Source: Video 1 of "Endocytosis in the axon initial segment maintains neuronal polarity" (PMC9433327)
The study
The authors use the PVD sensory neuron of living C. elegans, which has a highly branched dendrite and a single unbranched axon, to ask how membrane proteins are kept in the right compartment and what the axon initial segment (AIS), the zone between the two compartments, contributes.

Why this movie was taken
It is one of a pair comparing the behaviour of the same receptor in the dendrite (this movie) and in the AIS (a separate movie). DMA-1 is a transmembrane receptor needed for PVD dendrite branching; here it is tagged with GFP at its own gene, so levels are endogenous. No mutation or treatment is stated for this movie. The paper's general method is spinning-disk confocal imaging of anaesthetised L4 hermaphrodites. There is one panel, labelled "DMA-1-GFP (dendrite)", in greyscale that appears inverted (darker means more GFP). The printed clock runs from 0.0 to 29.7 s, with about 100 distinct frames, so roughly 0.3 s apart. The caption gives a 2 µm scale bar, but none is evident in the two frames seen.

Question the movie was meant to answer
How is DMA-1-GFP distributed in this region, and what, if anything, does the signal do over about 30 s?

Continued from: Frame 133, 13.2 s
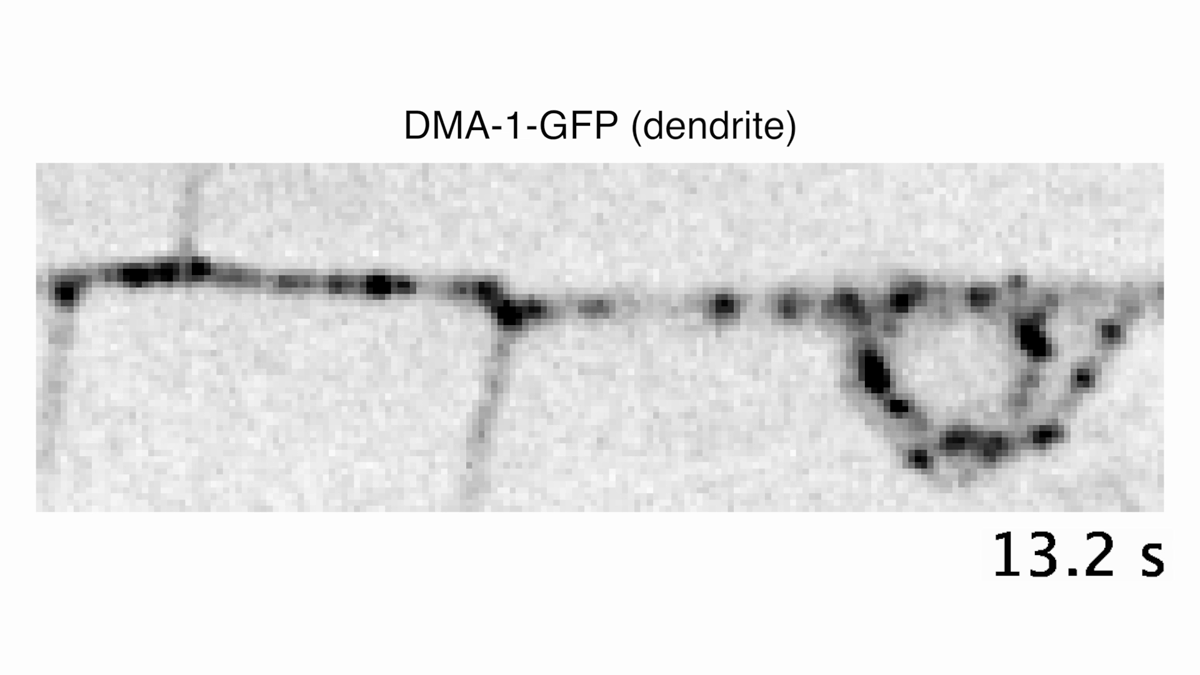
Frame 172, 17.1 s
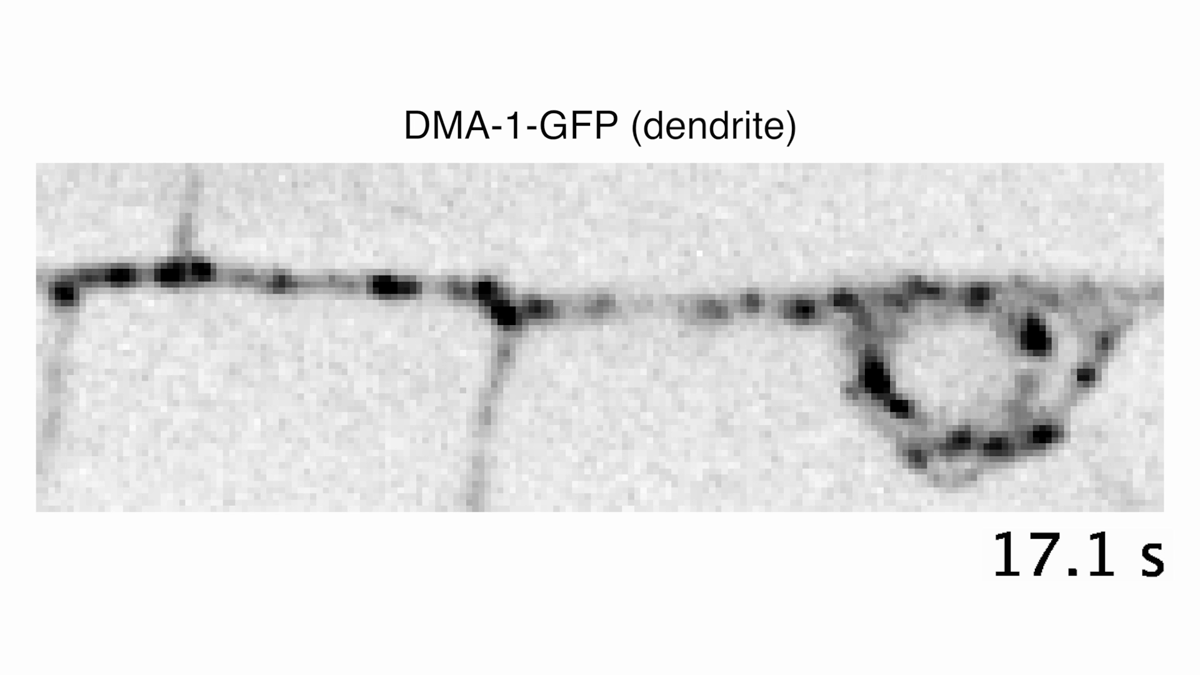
DMA-1 stores that had looked parked now break up, so even the larger pools turn over within seconds. The soma store near the base of the main dendrite, already fading, is only weak, spread-out signal by 15.0 s. It may have broken into smaller carriers or left focus, although the store beside it along the nucleus holds. The proximal dendritic punctum edges slightly toward the soma, so this loss is not a clear outward delivery.

Farther along, the punctum short of the first branch point reverses. It stepped outward until about 14.1 s, then moves back toward the soma through 17.1 s while weakening. Bidirectional movement of one carrier fits, as opposing motors can produce, though exchange between neighbouring spots is not excluded. Around the second branch point, separate masses merge near 15 s. Cargo then runs outward from 15.9 to 16.8 s toward the outermost branch point, leaving a new spot between them.

At the corner, the leading punctum weakens and slips slightly back but stays, as does its partner; this stall outlasts the first. The bar beside the nucleus shortens again, while the clustered signal at the soma base resolves into separate puncta by 15.6 s.

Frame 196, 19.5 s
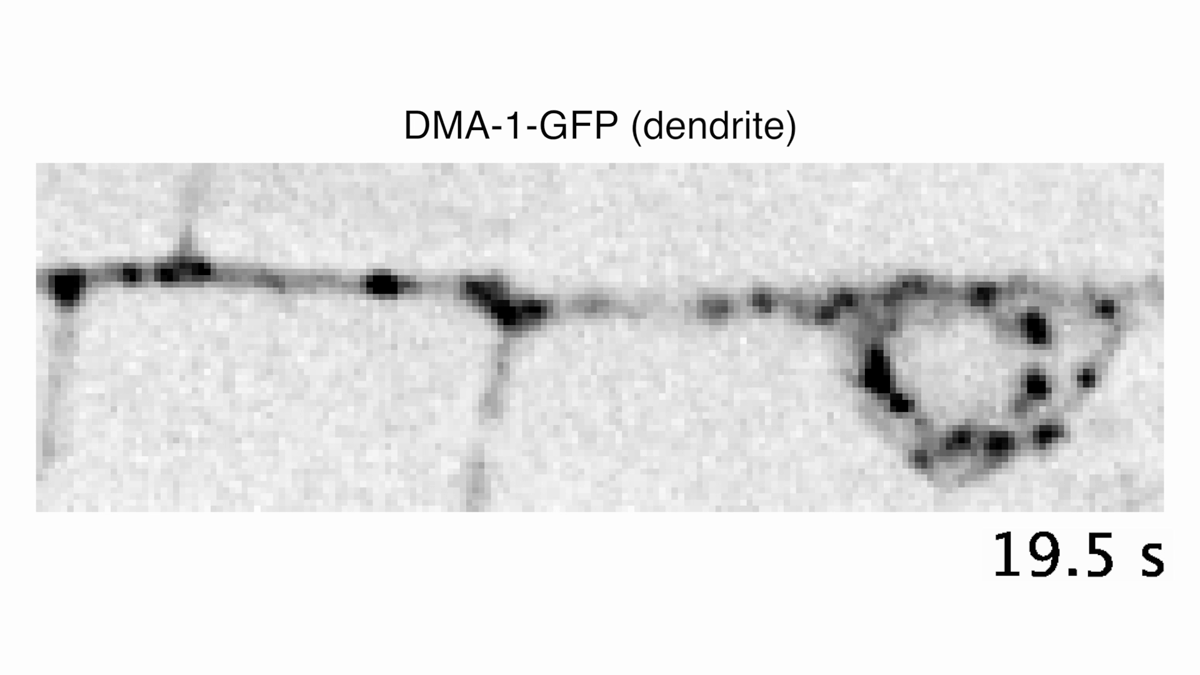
The store beside the nucleus now releases what looks like a DMA-1 carrier. Between 17.7 and 18.3 s the bar separates into two, and the lower spot shifts toward the soma base by 18.6 s, remaining distinct through 19.5 s. It lies along a faint strand that already linked the store to the base, perhaps a thin tubule or a cytoskeletal path. This revises my view that this store only extends and retracts; fission fits better here, though reattachment remains possible.

At the corner, the long stall ends: the leading punctum moves on from 18.6 s, and by 18.9–19.5 s a spot lies farther along the edge, where the process begins, and grows denser. Its partner stays, so the pause affects individual carriers rather than closing the route.

In the proximal dendrite, the punctum nearest the soma disperses by 18.3 s and signal gathers nearer the soma. The midway punctum, after a short outward return, also moves toward the soma from 18.3 to 19.2 s, so inward traffic is real here. Farther out, signal between the second and outermost branch points falls by roughly a fifth as the outermost store gains about as much, consistent with continued outward transfer.

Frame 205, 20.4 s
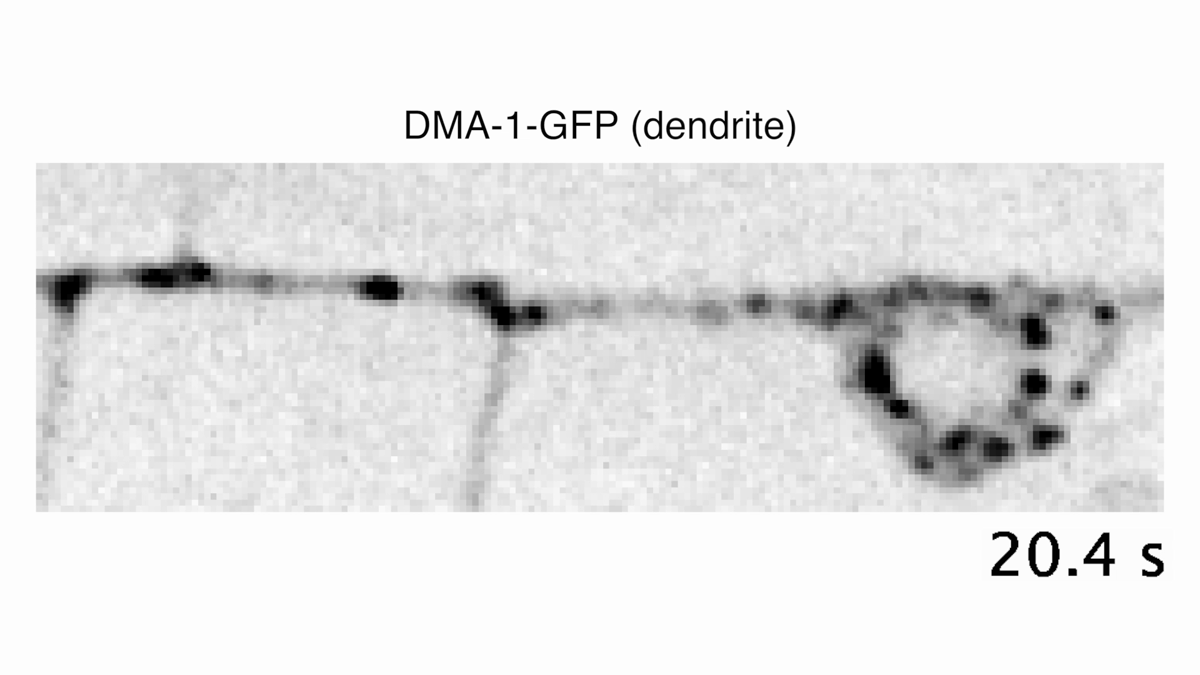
DMA-1 carriers do not move only outward: the partner left waiting on the soma edge now steps backward. It weakens by 20.1 s while holding its place, then by 20.4 s sits closer to the soma base, away from the corner, while the stores beside the nucleus stay still. One reverse step could be opposing motors pulling on the carrier or slack in a tether, and a longer inward run is needed to call it retrograde transport. The leading punctum remains near the start of the process, so it has paused again.

Around the second branch point, the separate outer spot joins its inner neighbour by 20.4 s, and no further growth of the outermost store is evident. The transfer I called continued and outward is therefore better described as two-way exchange.

At the base of the main dendrite, two touching spots draw together, perhaps cargo regrouping before export. The spot freed from the nuclear-side bar remains separate, which supports fission.

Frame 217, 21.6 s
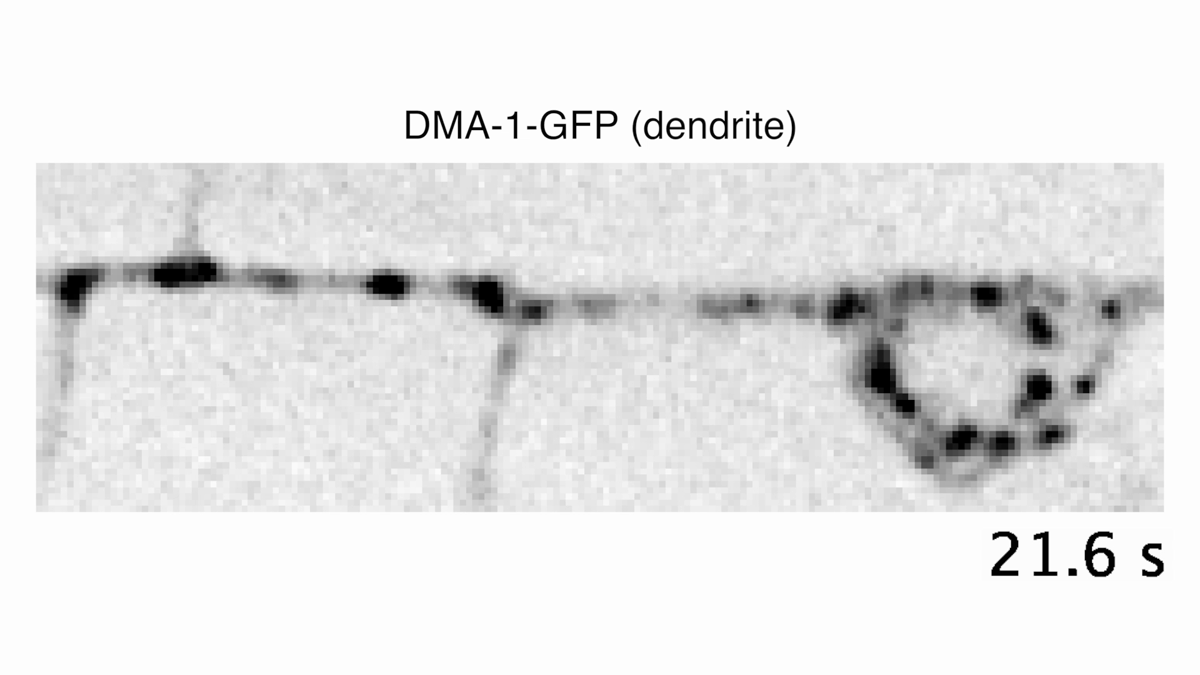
DMA-1 also redistributes within the first branch point, so the accumulation I had called parked exchanges cargo. At 20.4 s signal still fills the junction. By 21.0–21.6 s its centre has lost about a third, leaving a dense arm on the outer side and a weaker spot on the soma side. The outer arm gains some of this, so cargo pulled outward across the junction would fit. By 21.6 s a small punctum also lies just inside the side branch, so some may have left that way, although no single carrier is resolved crossing. At the second branch point, neighbouring masses draw into one compact store, while the midway punctum in the proximal dendrite weakens and spreads.

On the soma edge, the trailing carrier moves no further inward, so its backward step could still be a brief reversal or slack in a tether. The leading carrier also stays paused. Beside the nucleus, the rounded store again extends a short tail toward the soma base by 21.3–21.6 s, perhaps another tubule forming, with no new carrier released yet.

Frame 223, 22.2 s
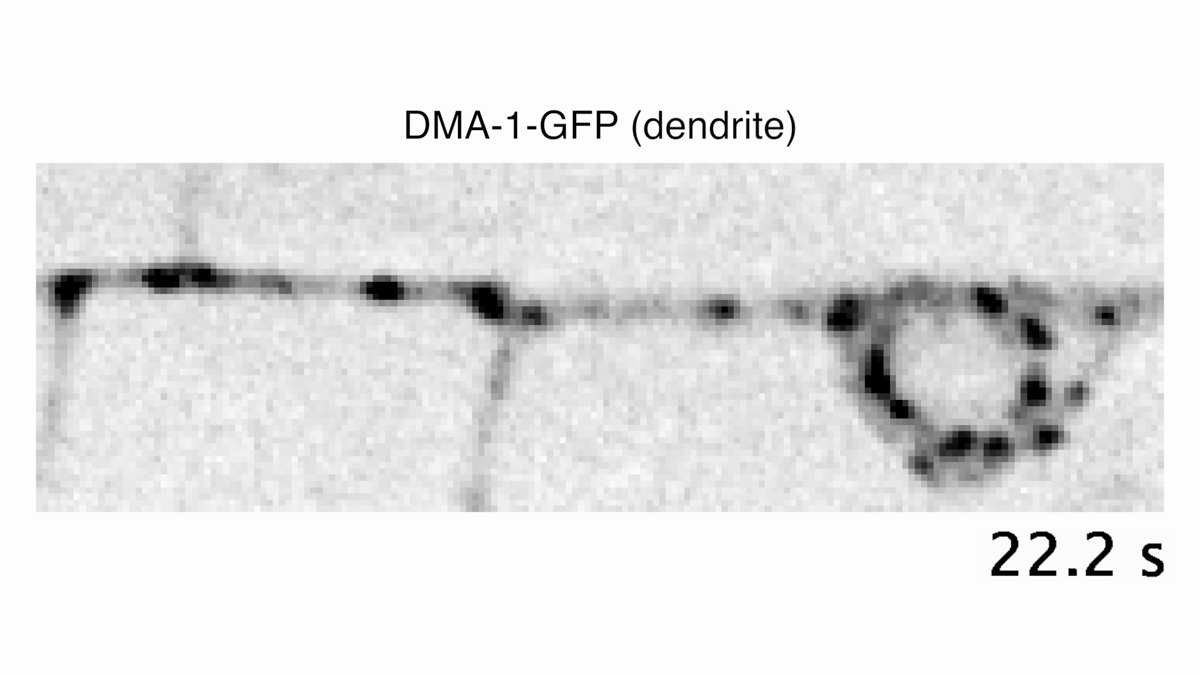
A DMA-1 carrier now advances outward along the stretch between the soma and the first branch point. At 21.6 s this stretch holds a weak, spread-out signal with a denser spot on its soma side. That spot lies farther out at 21.9 s and again at 22.2 s, when one compact punctum remains with little signal behind it. It had already been edging outward since about 20 s, so a run that ends in joining weaker cargo fits best. In the side branch at the first branch point, the punctum just inside the junction also moves farther along the branch by 22.2 s, evidence that vesicular DMA-1 enters higher-order branches.

Where this dendrite begins, the two touching spots close into one dense store by 22.2 s. That continues the regrouping seen at 20.4 s, with no export yet. The second branch point does the reverse: its compact mass loosens, with the densest part now on its outer side.

On the soma edge, both carriers stay paused. The short tail beside the nucleus fades without a visible release.

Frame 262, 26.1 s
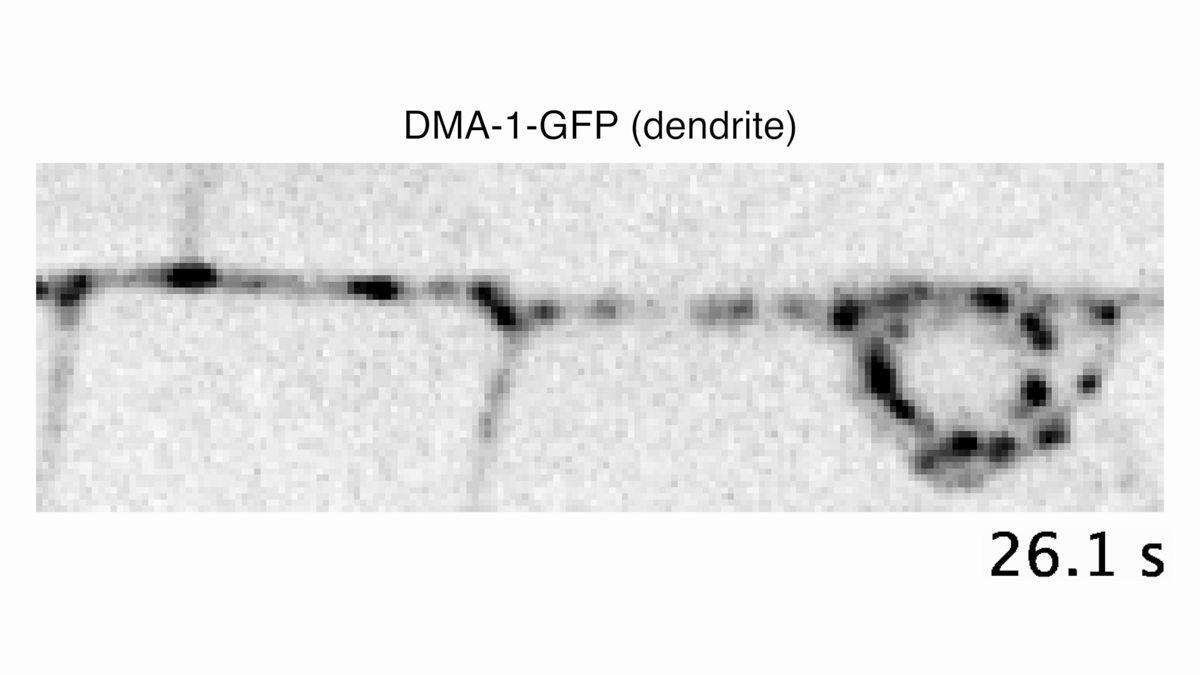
The carrier left waiting on the soma edge reverses direction and heads for the corner again. It first creeps inward through 23.4–23.7 s, completing a slow backward excursion of about its own width since 20 s, then moves outward by 24.6 s and stalls, smaller and denser. The leading carrier has not moved. Slow reversal and restart would fit opposing motors, or a motor re-engaging after a slack tether.

DMA-1 also enters finer and more distant parts of the dendrite. In the side branch, the small punctum travels away from the first branch point until 23.4 s, then fades. From the second branch point, signal shoots outward at 23.4–23.7 s and reaches the outermost store by 24.0 s. That store then extends outward by 24.6 s and parts in two by 25.2 s; at 26.1 s the junction is weaker, with a separate punctum farther out. Delivery followed by fission with outward transport fits.

The punctum short of the first branch point weakens after 22.8 s and drifts back toward the soma by 24.3 s, so the advance suggested at 22.2 s was reversed. At the first branch point the centre partly refills, while cargo at the second regathers into one compact store.

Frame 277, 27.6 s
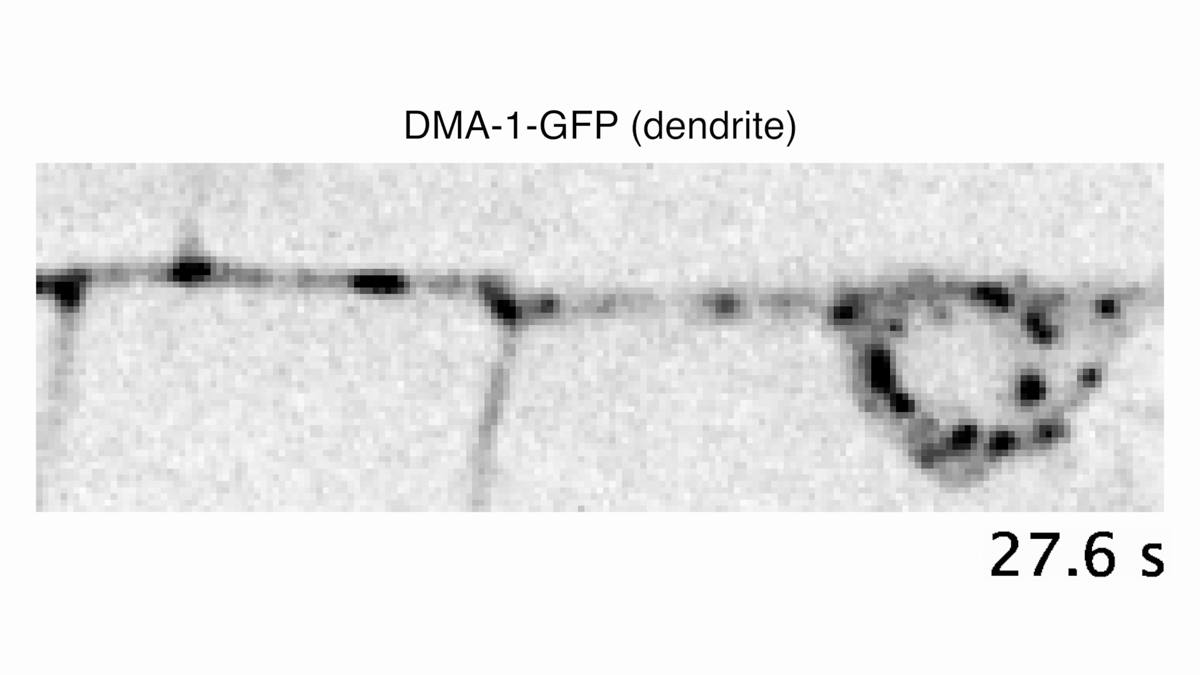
DMA-1 carriers regroup in the dendrite while those in the soma mostly pause. Midway between the soma and the first branch point, the scattered weak spots gather into one distinct punctum by 27.0 s, which lasts through 27.6 s. Separate carriers clustering or fusing would fit. Cargo that had dispersed here can thus reassemble within seconds, although material returning to focus could contribute.

At the outermost branch point in view, the junction fills in again and its signal becomes continuous with the punctum just beyond. Cargo returning or new cargo arriving would both fit, so the split I read as outward transport may not have been a lasting departure. At the first branch point, the outer part weakens and DMA-1 concentrates further on the soma side.

The two carriers on the soma edge and the rounded store beside the nucleus hold their places, so the stop near the corner continues. The store at the second branch point also persists, showing that individual DMA-1 pools turn over on different schedules.

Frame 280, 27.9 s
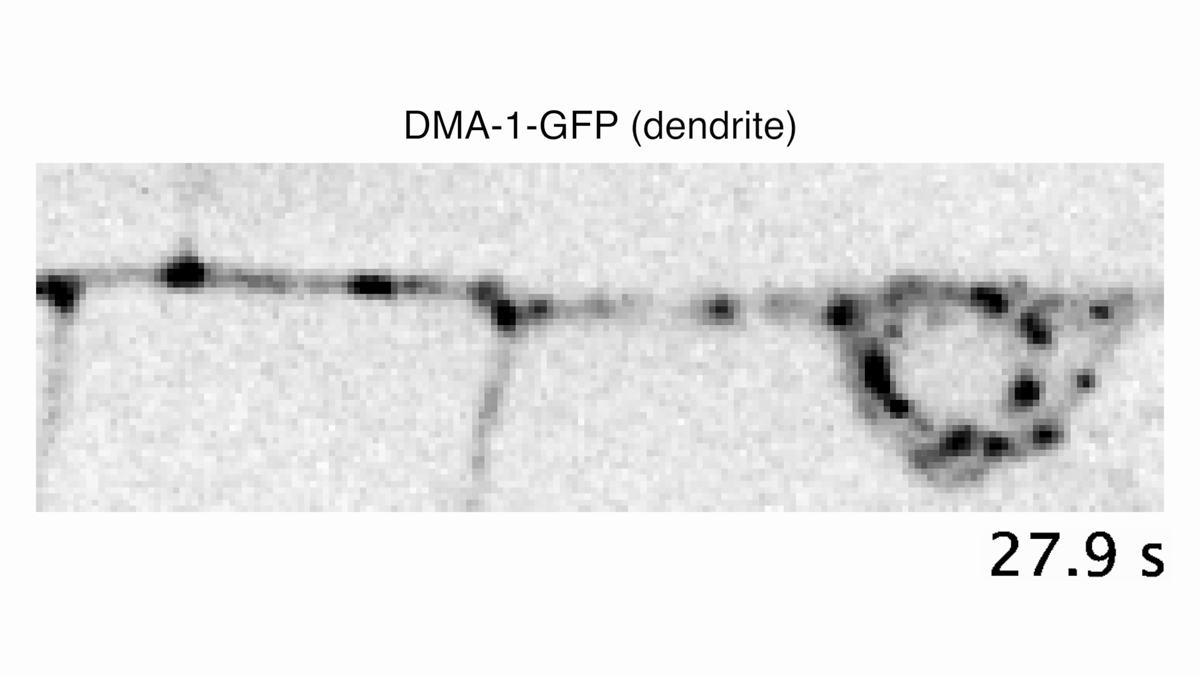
Most DMA-1 carriers stay paused over this 0.3 s step. The soma, side branches and dendritic stores all shift together by about the same small amount, so this is the worm or the neuron moving rather than transport. Measured against the cell, the trailing carrier on the soma edge, the rounded store beside the nucleus and the punctum midway along the proximal dendrite all keep their places. The midway punctum's persistence supports real regrouping there over a passing overlap.

The clump low on the soma edge, which earlier seemed to release carriers, looks slightly denser, but the difference is no larger than its usual frame-to-frame variation, so there is no evidence that it is gathering receptor. The leading carrier near the corner weakens a little without advancing, which a slight focus change could explain. Pauses longer than a single frame are thus the ordinary state of these carriers, with movement confined to brief bursts.

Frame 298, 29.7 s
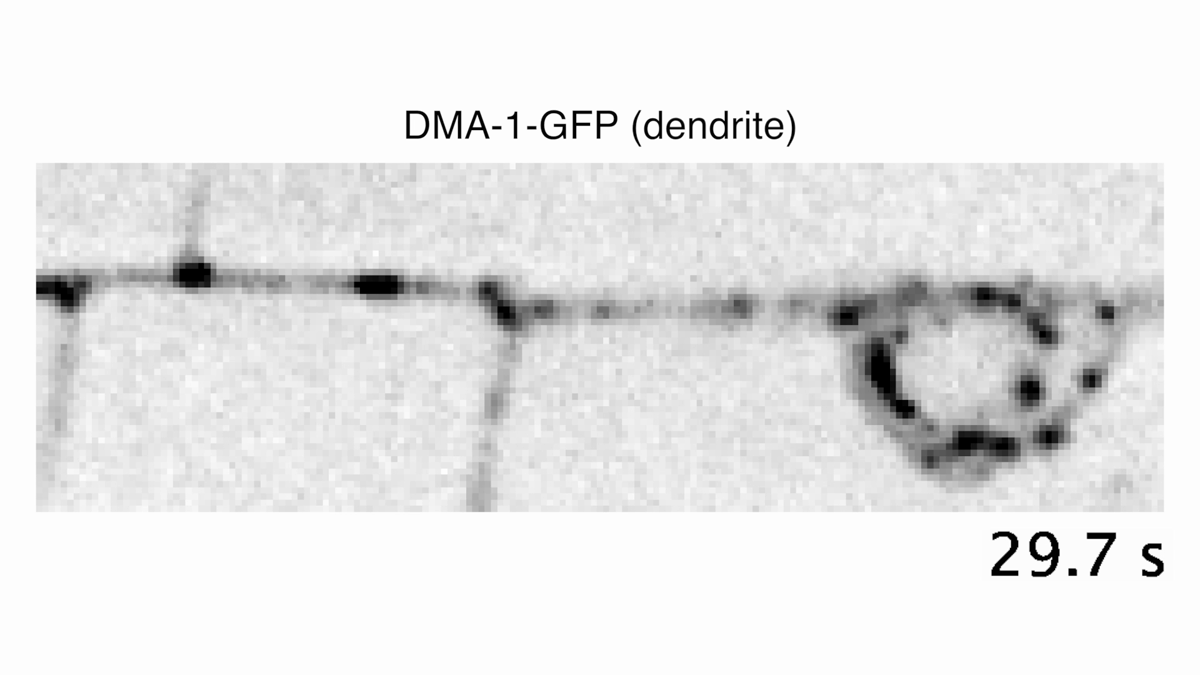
DMA-1 carriers near the soma corner stay paused to the end, while cargo in the proximal dendrite disperses again. The punctum midway to the first branch point weakens by 28.2 s and is only faint, spread-out spots by 28.8 s, without a resolved carrier leaving. Regrouping there was therefore short-lived, and breakup or loss of focus could both explain its end. On the soma edge, both carriers shift only with the cell, and the leading one is distinct again, so its dimming at 27.9 s was probably a focus change, not lost cargo.

In the side branch at the first branch point, a small punctum lies just outside the junction at 28.5 s and farther along at 29.1 and 29.7 s, so DMA-1 carriers enter this branch repeatedly. The nuclear-side store and those at and before the second branch point persist.

Over 30 s, DMA-1 thus sits in long-lived stores and a weaker continuous pool, while smaller carriers run between branch points, move in bursts, pause, split and regroup, sometimes reversing. This fits motor-driven vesicle or endosome traffic, although surface receptor mobility remains untested. The AIS movie must supply the contrast.

